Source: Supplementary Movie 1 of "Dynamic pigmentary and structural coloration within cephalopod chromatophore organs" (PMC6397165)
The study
The authors examine the optics and composition of chromatophore organs in the squid Doryteuthis pealeii, using microscopy of live and excised skin, proteomics, antibody labelling and modelling. Each chromatophore is a pigment cell (yellow, red or brown) that radial muscles pull out into a flat disc. Deeper in the skin lie iridophores, widely spaced patches of cells known to reflect iridescent light.

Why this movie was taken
It gives a low-power view of the intact animal. It shows the anterior mantle of a living, unanaesthetised squid, which moves as the animal breathes. No stain or label is used; colours are those of the skin under a hand-held light pipe plus ambient daylight. The mantle is tiled with "discoid units": one central brown chromatophore encircled by about a dozen smaller brown and red ones, with several dozen yellow ones ringed between them. Single view, filmed at 60 fps; no clock or scale bar is visible in the supplied frames.

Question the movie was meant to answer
How does light reflect from the skin of a living squid, where on the skin, and does this change as the skin moves relative to the light?

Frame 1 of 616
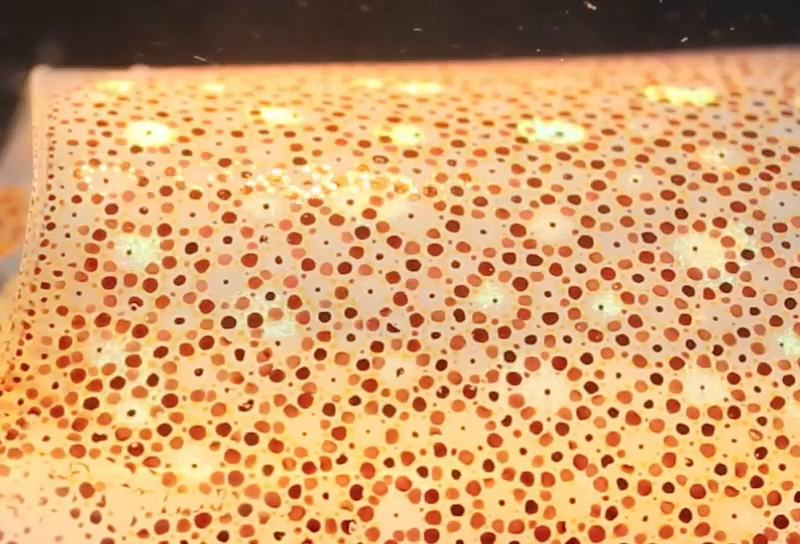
The mantle skin controls colour with two layers. In the upper layer each chromatophore is a pigment sac ringed by radial muscles. In squid generally, motor neurons excite these muscles to stretch the sac into a disc, and it recoils elastically when they relax. Deeper iridophores hold stacked reflectin platelets that reflect by interference, so their brightness and hue depend on the angles of light and view. Breathing tilts the mantle, testing whether each reflection is fixed in strength or depends on geometry.

At this moment the chromatophores are in mixed states. Many red and brown cells in the rings are partly expanded discs, while many central brown cells are retracted to dots, leaving pale skin around them that exposes the layer below. Separate shining patches, several surrounding such a dot, are probably iridophores. They are most intense on the far, curving shoulder and weaker or absent in many units facing the camera, as expected if orientation matters, though uneven lighting could contribute.

A band of much smaller glints lies among and over the ring chromatophores. It starts as sparse specks near the mantle's front edge and is densest farther back, beside one pale yellow patch. These could be reflections from the chromatophores themselves or from skin bulging over them. Specks floating at several depths beyond the mantle suggest that the squid is under water, where gloss from the skin surface should be weak, but one frame cannot separate the two.

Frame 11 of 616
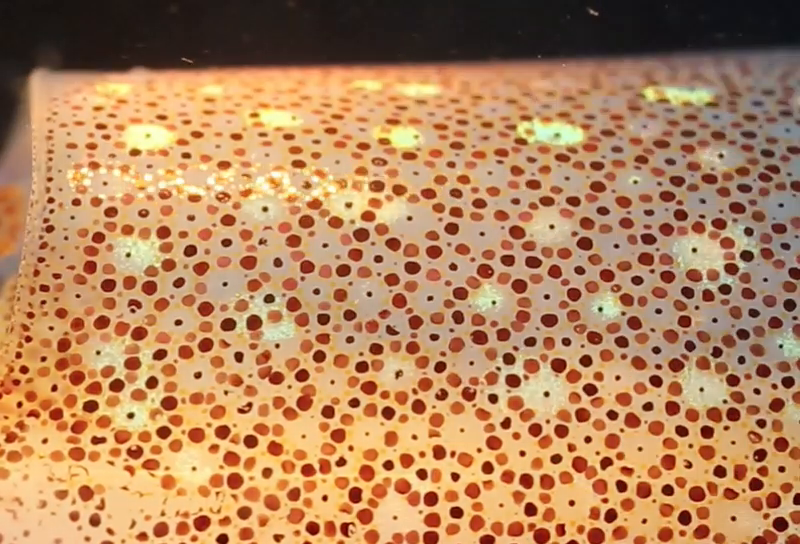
The chromatophores hold their state over this sixth of a second: the same sacs stay expanded or retracted, and the mantle shifts only slightly. Muscle-driven pigment change therefore cannot explain the new pattern of shine. The lamp's warm pool of light has moved toward the mantle's front edge, probably as the hand-held pipe moved, leaving the rear skin in cooler daylight.

The small glints follow this change. Ring chromatophores nearer the front edge now carry strong golden glints, while those at the rear end of the band have lost theirs without changing size. The glints therefore depend on light geometry. This fits a directional reflector in or over each chromatophore, but wet skin domed over the sacs could behave the same way.

The presumed iridophores stay in the same units. Several camera-facing patches now stand out more clearly as greenish, perhaps because the warm light over them has faded or because their reflection changed with angle.

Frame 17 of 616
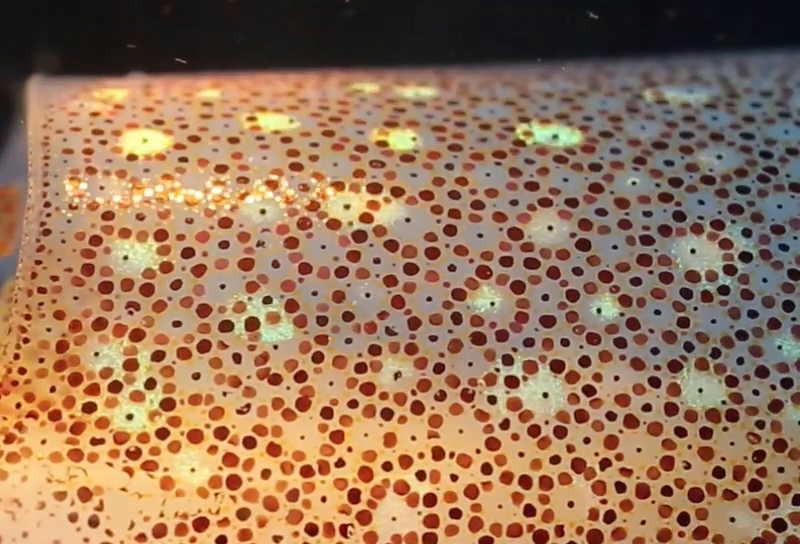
The chromatophores again hold still while the reflections shift. Over this tenth of a second the same sacs stay expanded or dot-like, so the changes in shine come from lighting and skin geometry, not from the radial muscles. The mantle shoulder nearest the front edge sinks slightly, perhaps with breathing.

The presumed iridophores do not all respond alike. On the far shoulder, the rearmost patch fades steadily to a pale streak as the lamp's warm light leaves that skin, while the next patch forward stays brilliant although the skin around it also cools. A difference in platelet tilt or the lamp's edge could explain this. Among camera-facing units, a cluster wrapped around expanded ring chromatophores toward the front becomes brighter and more granular.

The glint band shifts a little farther than the skin beneath it, away from the shoulder, and so lights partly different chromatophores. That strengthens the case for angle-dependent reflection, but still does not exclude wet, domed skin.

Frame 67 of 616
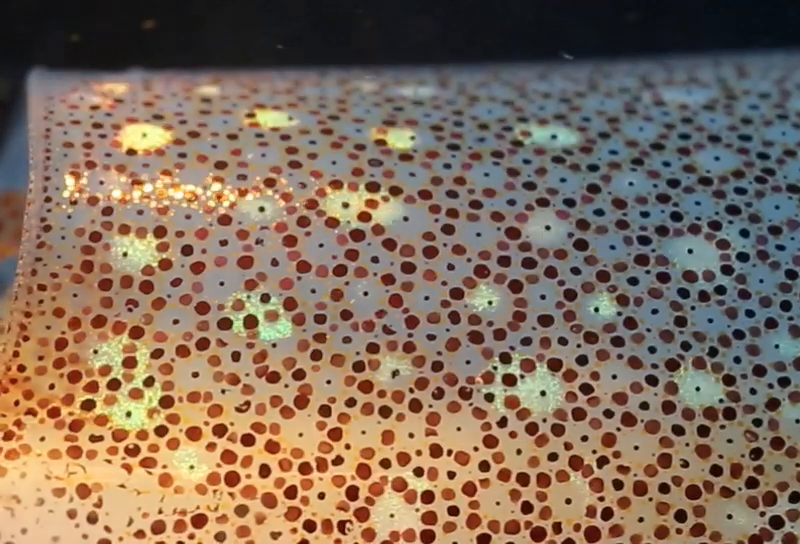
The mantle takes most of one breath in these 0.8 s. The rear shoulder sinks and rises again by about one ring-sac diameter, and the skin slides toward the front edge and starts back. Meanwhile the chromatophores' shine nearly vanishes and returns while the large discs keep their size, so neither muscle contraction nor pigment movement is needed to explain it. As the lamp's warm light recedes, the golden glints dwindle to a few specks and the ring chromatophores there look plain red and brown. When the light returns, the glints do too. The band moves away from the shoulder relative to the skin as the mantle sinks, then back as it rises, ending with a shorter rearward reach. Lamp and breath change together here, so either could move the band.

The presumed iridophores follow a different course. Most shoulder patches fade and partly recover, while the foremost stays bright throughout. A camera-facing cluster near the front edge keeps almost its full brightness while the skin around it dims by about a seventh, so it stands out more. Dimming alone would have darkened both, which fits platelets whose tilt favours the new light angle. Rearward, a large patch loses its sparkle and turns smooth and pale.

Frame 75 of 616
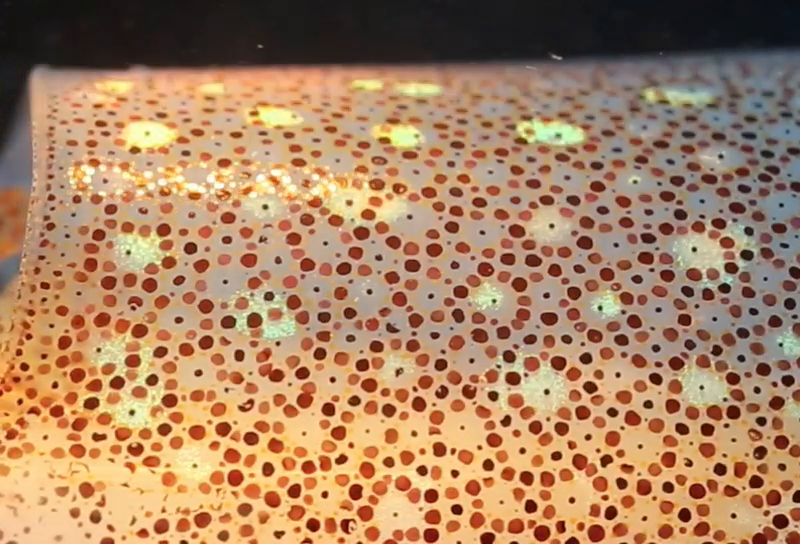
The skin's reflectors respond to the returning lamp within about 0.13 s, while the chromatophores hold their sizes, so geometry is again changing the shine rather than muscle. As warm light spreads rearward, the glint band lengthens and shifts toward the shoulder relative to the skin. Red and brown ring chromatophores that were plain moments ago now glitter, including those at the edge of a large iridophore patch. This rapid recruitment means many chromatophores can glint when suitably lit, though wet, domed skin still could too.

The presumed iridophores respond in opposite directions. Rear shoulder patches go from pale streaks to vivid yellow-green, probably because light now meets their platelets at a favourable angle. Clusters facing the camera near the front become paler as surrounding skin warms, reversing their earlier brightening. Farther back, granular shine spreads around one patch among its ring chromatophores. Uniform brightening cannot explain these differences, although camera exposure may contribute to the paling.

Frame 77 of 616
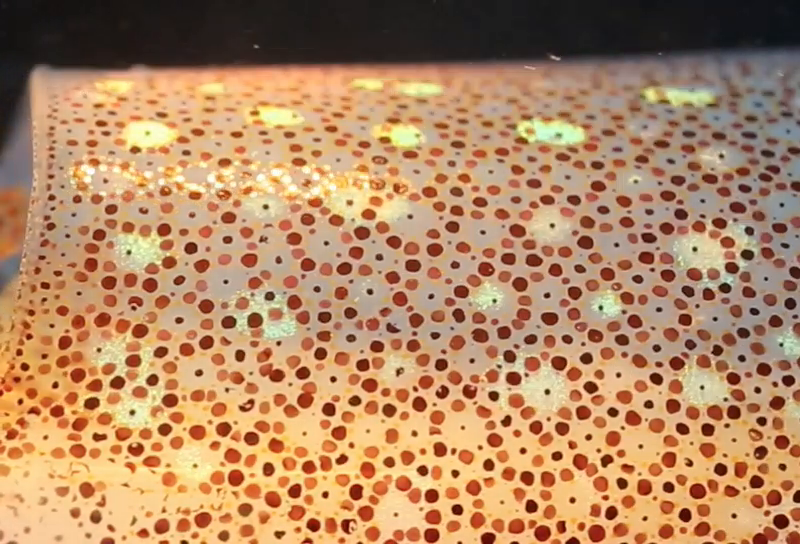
The chromatophores and their muscles do nothing visible in these 33 ms, as the same sacs stay expanded or dot-like and the mantle barely moves. In this species, a startle expansion begins about 50 ms after a flash and lasts 0.2–0.4 s (PMC8250766). Tiny muscle-driven twitches can be complete within 33 ms in another squid (PMC3069962), but none is visible here, so this interval mainly isolates the effect of light.

The chromatophore glints continue their rearward spread as the lamp's warm light advances. A few red and brown ring cells just beyond the previous end of the band pick up faint golden specks, and the glints farther forward are redistributed among cells that have not moved. They still gather on or beside chromatophores, with darker gaps of pale skin between, so the reflecting surface appears tied to these organs. Whether it lies in the cells or in the skin domed over them remains open.

The presumed iridophores keep their places and nearly the same brightness, so their sharp changes of the previous interval have largely levelled off.

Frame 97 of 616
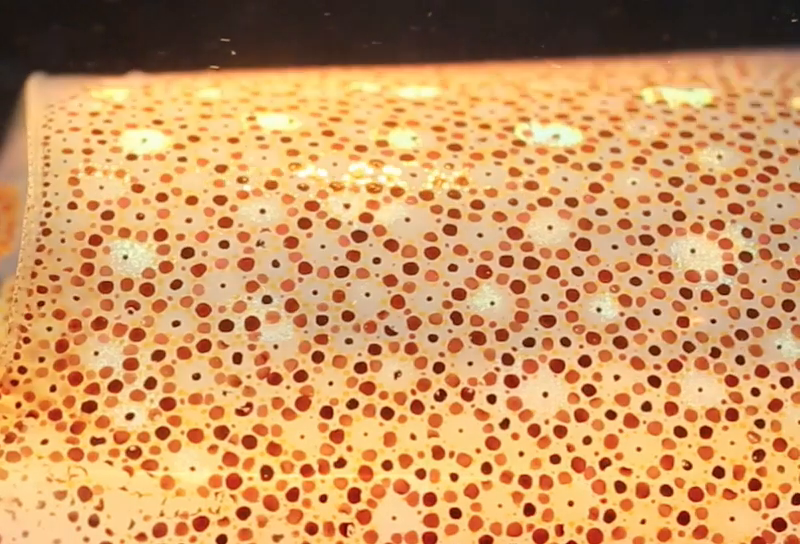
The reflectors over the chromatophores are again changing what they return while the large discs beneath them keep their sizes over this third of a second. Elsewhere the muscles are not silent: several small, half-retracted brown cells in the rear rings expand, two of them to about twice their area. Small expansions of this kind are nerve-driven in another squid, where they occur even under a steady pattern (PMC3069962).

The glints first thin out and extend rearward, then the front-edge group fades to faint specks as that part of the mantle sinks by about half a sac diameter at the start of a breath. Those front ring chromatophores look almost plain red and brown although the skin around them is brighter. Losing glints under more light suggests that intensity alone does not control them and that the angle between lamp, surface and camera matters, though brighter skin also hides faint specks. Lamp movement and breathing tilt may both contribute.

The presumed iridophores stay in place but contrast less with the warming skin. Shoulder patches turn from yellow-green toward pale yellow or white, and several camera-facing clusters lose their greenish grains. Changed interference angles could explain this, but warm light scattered from surrounding tissue and camera exposure could also wash out their colour.

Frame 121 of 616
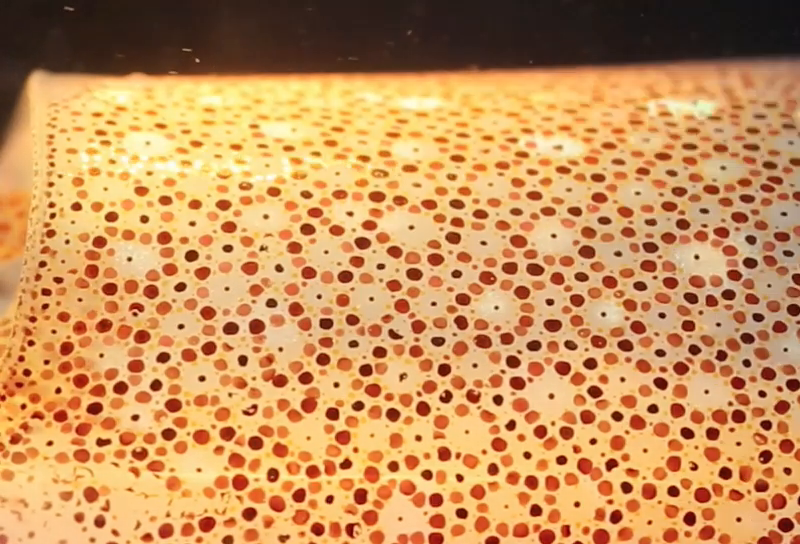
The mantle completes a breathing stroke in these 0.4 s, its rear shoulder sinking by nearly one sac diameter while the lamp's warm light first spreads and then withdraws from the rear. The large ring discs keep their sizes; two small brown cells near the rear that had just expanded shrink back by about a third, so some radial muscles are still changing tension there.

The glints move to new cells. The rear group slides onto ring cells nearer the shoulder, and about two thirds of the way through a front group lights up, over cells one row closer to the shoulder than those that glittered before. The two then join into a row starting near the front edge while the old rear end goes dull. Different cells therefore take their turn under a favourable angle, but sinking skin and a moving lamp could each set that angle.

The presumed iridophores pale as the warm light floods the skin. The front shoulder patch hardly changes in brightness, but it is close to the camera's limit and the skin around it catches up, so its seeming dullness says little about its platelets. When the rear skin cools, its shoulder patch regains a faint green, which suggests its colour was masked more than lost.

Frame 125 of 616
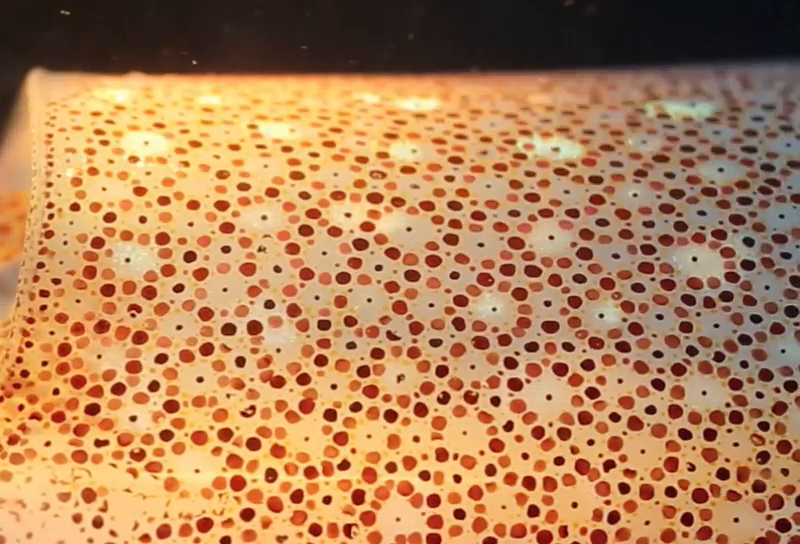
The chromatophores lose almost all their glitter in about 67 ms while the large discs keep the same sizes, too brief an interval for much muscle-driven expansion. As the lamp's warm light draws back toward the mantle's front edge, the golden glints over the ring chromatophores weaken, then almost vanish, leaving a few specks near that edge. Skin beneath the lost band is still warmly lit, so the light's angle has probably changed along with its strength. Smooth skin domed over the sacs could respond in the same way.

The presumed iridophores stand out more as the glints fail, but mainly because the skin around them dims. The front shoulder patch returns as much light as before and now looks crisp and pale yellow against darker skin. The rear shoulder patches actually grow dimmer while their yellow-green shows more clearly. Persistence through the same change that extinguishes the glints still suggests that these deeper reflectors accept a wider range of angles, and platelet spacing need not have changed.

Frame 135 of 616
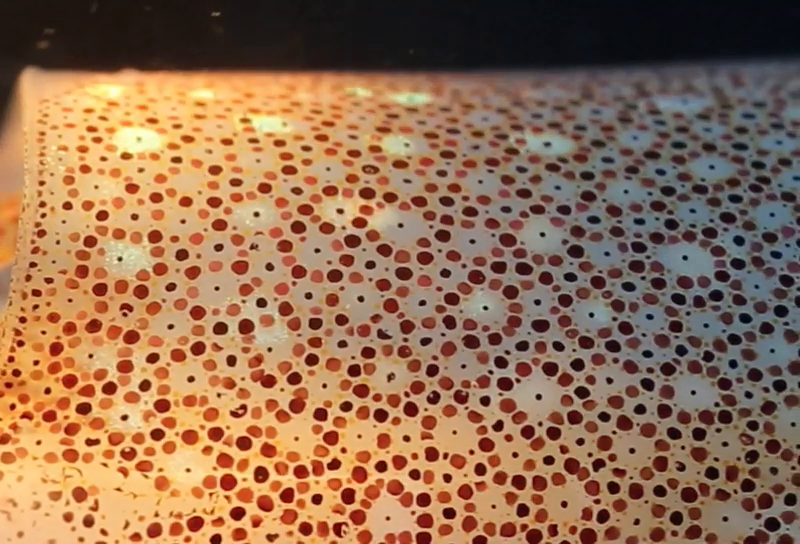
The iridophores now respond according to place, while the large discs of the chromatophores hold their sizes through this 0.17 s. As the lamp's warm light retreats toward the mantle's front edge, the rearmost shoulder patch fades over about 0.1 s from yellow-green to a pale, smooth area, in step with the skin around it. A large camera-facing patch behind the glint region loses its sparkle over the same time. Both keep their outlines, so the reflecting tissue is still there, probably returning only diffuse daylight. Platelet remodelling would be too slow to explain so quick a loss.

The next shoulder patch forward also dims, while the foremost one stays as bright as before and a camera-facing cluster near the front edge looks slightly more granular against darker skin. The retreating light explains most of this difference, and angle may add to it. In the same moment the mantle slides toward its front edge by more than half a sac diameter as it begins to recover from its sunken state, so skin motion is not negligible.

Chromatophore glints remain scarce, with only faint specks near the front edge. Rear brown sacs look almost blue-black, probably because daylight now dominates there.

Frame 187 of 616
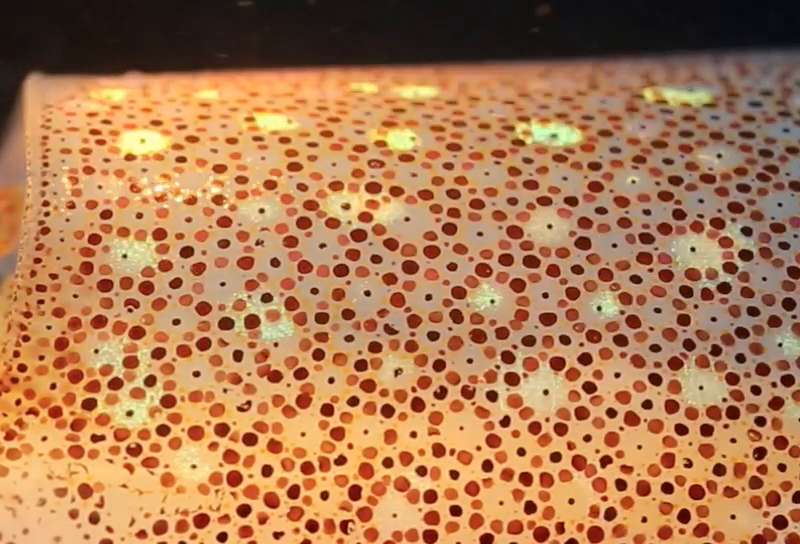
The iridophores recover their shine over a wide area within this 0.87 s. The lamp's warm light first withdraws, and for about half a second the rear and middle patches stay smooth and grey-blue, probably scattering only daylight. The foremost shoulder patch and the clusters near the front edge keep shining. When the light sweeps back, shoulder patches turn vivid yellow to green within about 0.3 s, the rearmost last, and camera-facing units regain their grains. The earlier loss was therefore reversible, in the same tissue. In squid generally, chemically driven iridophore tuning takes seconds or longer, so platelet remodelling is unlikely.

The large ring discs keep their sizes, but several small brown cells toward the rear expand again, a few by half or more in area. Their radial muscles are therefore active under an otherwise steady pattern, as nerve-driven miniature oscillations are in another squid (PMC3069962). Where granular patches spread into the rings, expanded sacs interrupt them, as expected if pigment screens a deeper reflector.

Apart from a few specks kept at the very front edge, chromatophore glints return late and only in a short band near that edge. Most other sacs stay plain under warm light, so illumination alone is insufficient. The rear shoulder rises by about one sac diameter as the mantle refills, so breathing tilt may contribute as much as the lamp.

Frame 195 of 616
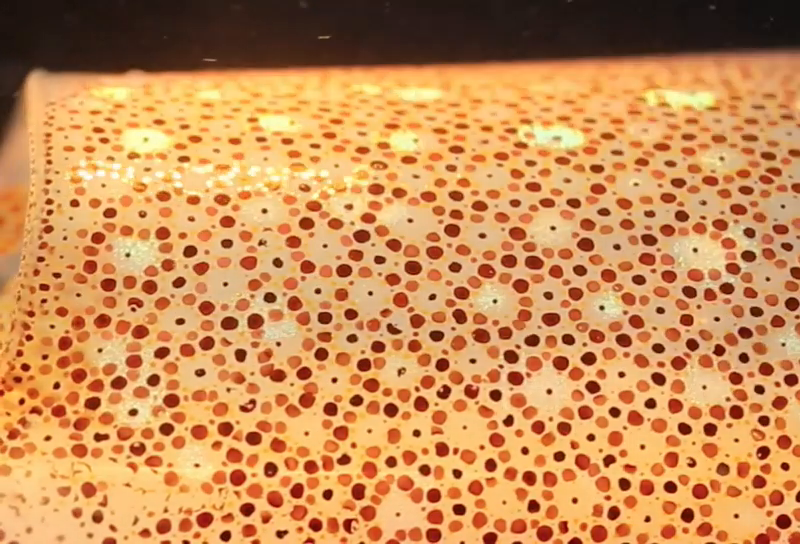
The chromatophores regain their glitter over a wide stretch of skin within 0.13 s, while the same sacs stay expanded or dot-like, so muscle action is again unnecessary. As the lamp's warm light spreads, the short glint band near the front edge brightens, reaches roughly twice as far rearward, and slides toward the shoulder while the skin itself barely moves. Ring chromatophores that were plain red or brown now carry one or a few golden specks each. A reflector that lights different cells in turn fits a narrow range of favourable angles, but wet, domed skin remains possible.

The presumed iridophores mostly lose contrast. Shoulder patches pale from yellow-green toward cream, and the front camera-facing clusters lose much of their green grain. One yellow patch just below the band's new rear end fades almost into the skin as nearby chromatophores begin to glint. That local opposition supports separate reflectors, although brighter surrounding skin and camera exposure could exaggerate it. Rear camera-facing patches keep some of their grains.

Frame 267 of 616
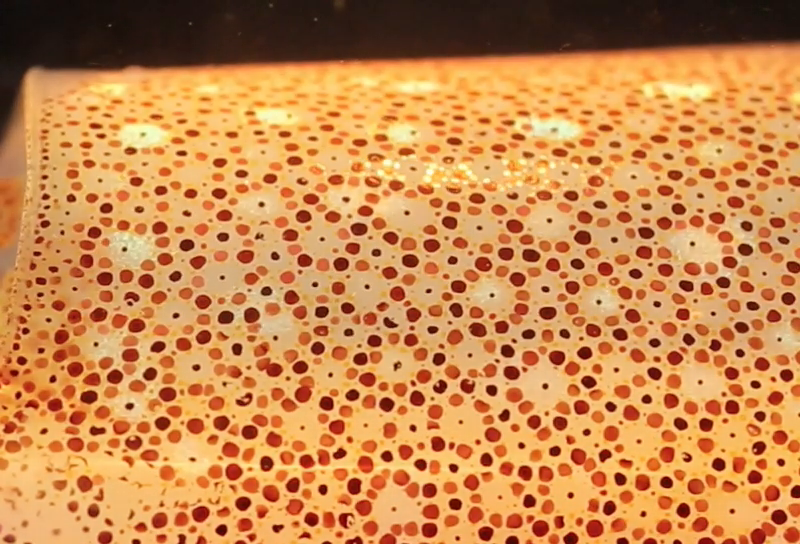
The chromatophores hand their glitter from one group to another over this 1.2 s, during nearly one full breath in which the rear shoulder sinks and rises again by more than a sac diameter. Within about 0.2 s the glints leave most ring chromatophores at the front edge and light plain ones farther back. As warm light floods the mantle, the band slides toward the shoulder, then returns as the light eases. The same clusters then glitter again, on either side of a unit whose central brown cell is a dot, with a gap over its pale skin. They do so first with the rear shoulder fully sunk and later with it raised, so lamp movement must share in setting the angle. This repeatable pattern ties the reflecting surfaces to fixed sites at the ring chromatophores, but skin domed over each sac would also repeat.

The large discs keep their sizes, so the glints need no muscle action. Away from them, the small brown cells near the rear that had expanded shrink by about a third and partly re-expand, a local pulsing of pigment cells that does not follow the glints.

The presumed iridophores whiten under the flood, and many camera-facing patches almost merge with the skin. Several shoulder patches and camera-facing grains partly recover by the end, consistent with reversible masking by scattered light and overexposure, perhaps with some change of angle.

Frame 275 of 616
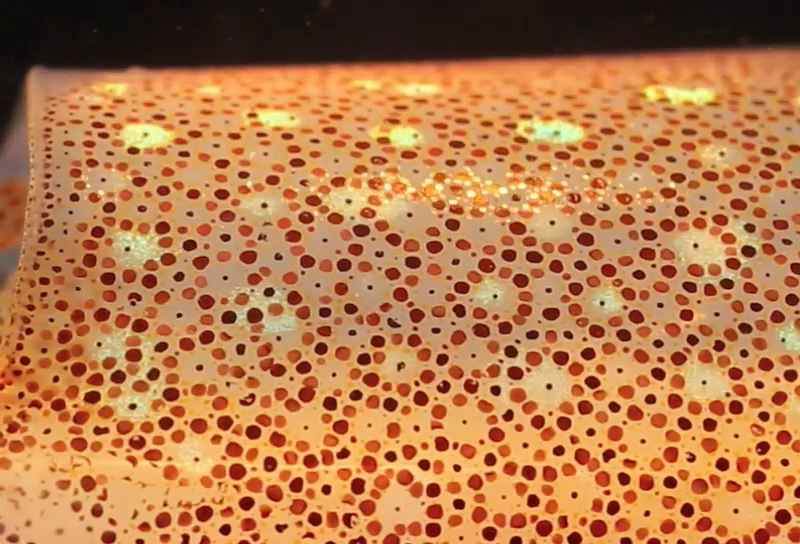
The two kinds of reflector now strengthen together, within 0.13 s, while the chromatophores keep their sizes. As the lamp's warm light eases over the front and middle mantle, the glint band widens away from the shoulder and lengthens both ways. Ring chromatophores that were plain gain golden specks. Near the front edge, a separate group builds steadily around one retracted central cell, on or beside its ring cells. More glints under weaker light again point to angle, and the mantle shifts too little to make the lamp's movement an unlikely cause. Wet, domed skin remains possible.

The presumed iridophores deepen from cream to yellow-green on the shoulder, and camera-facing patches regain greenish grains, which expanded brown sacs interrupt. Less scattered warm light and overexposure probably unmask much of this colour. One pale patch beside the band brightens as neighbouring chromatophores gain glints, so the opposition described earlier is not a rule: the two reflectors' favourable angles can overlap.

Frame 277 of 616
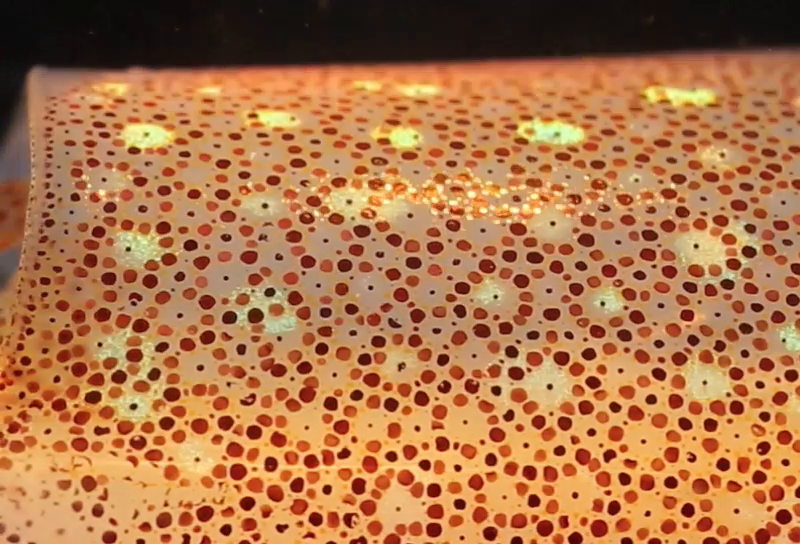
The chromatophores continue the same glint trend during these 33 ms, while their radial muscles produce no visible change in the sacs. The golden specks become denser over ring chromatophores at the front half of the band. The separate group around the retracted central cell near the front edge also brightens slightly, while the sparse rear end gains little. With the mantle almost still, this uneven gain is better explained by a small change in the lamp's angle than by anything the cells did. It does not separate a reflector inside the chromatophores from wet skin domed over them.

The presumed iridophores keep their positions and grain. Two shoulder patches turn slightly from green toward yellow, through a small shift in interference angle or more warm light on them. The pale patch under the band's rear end also stands out a little more, again brightening alongside nearby glints rather than opposing them.

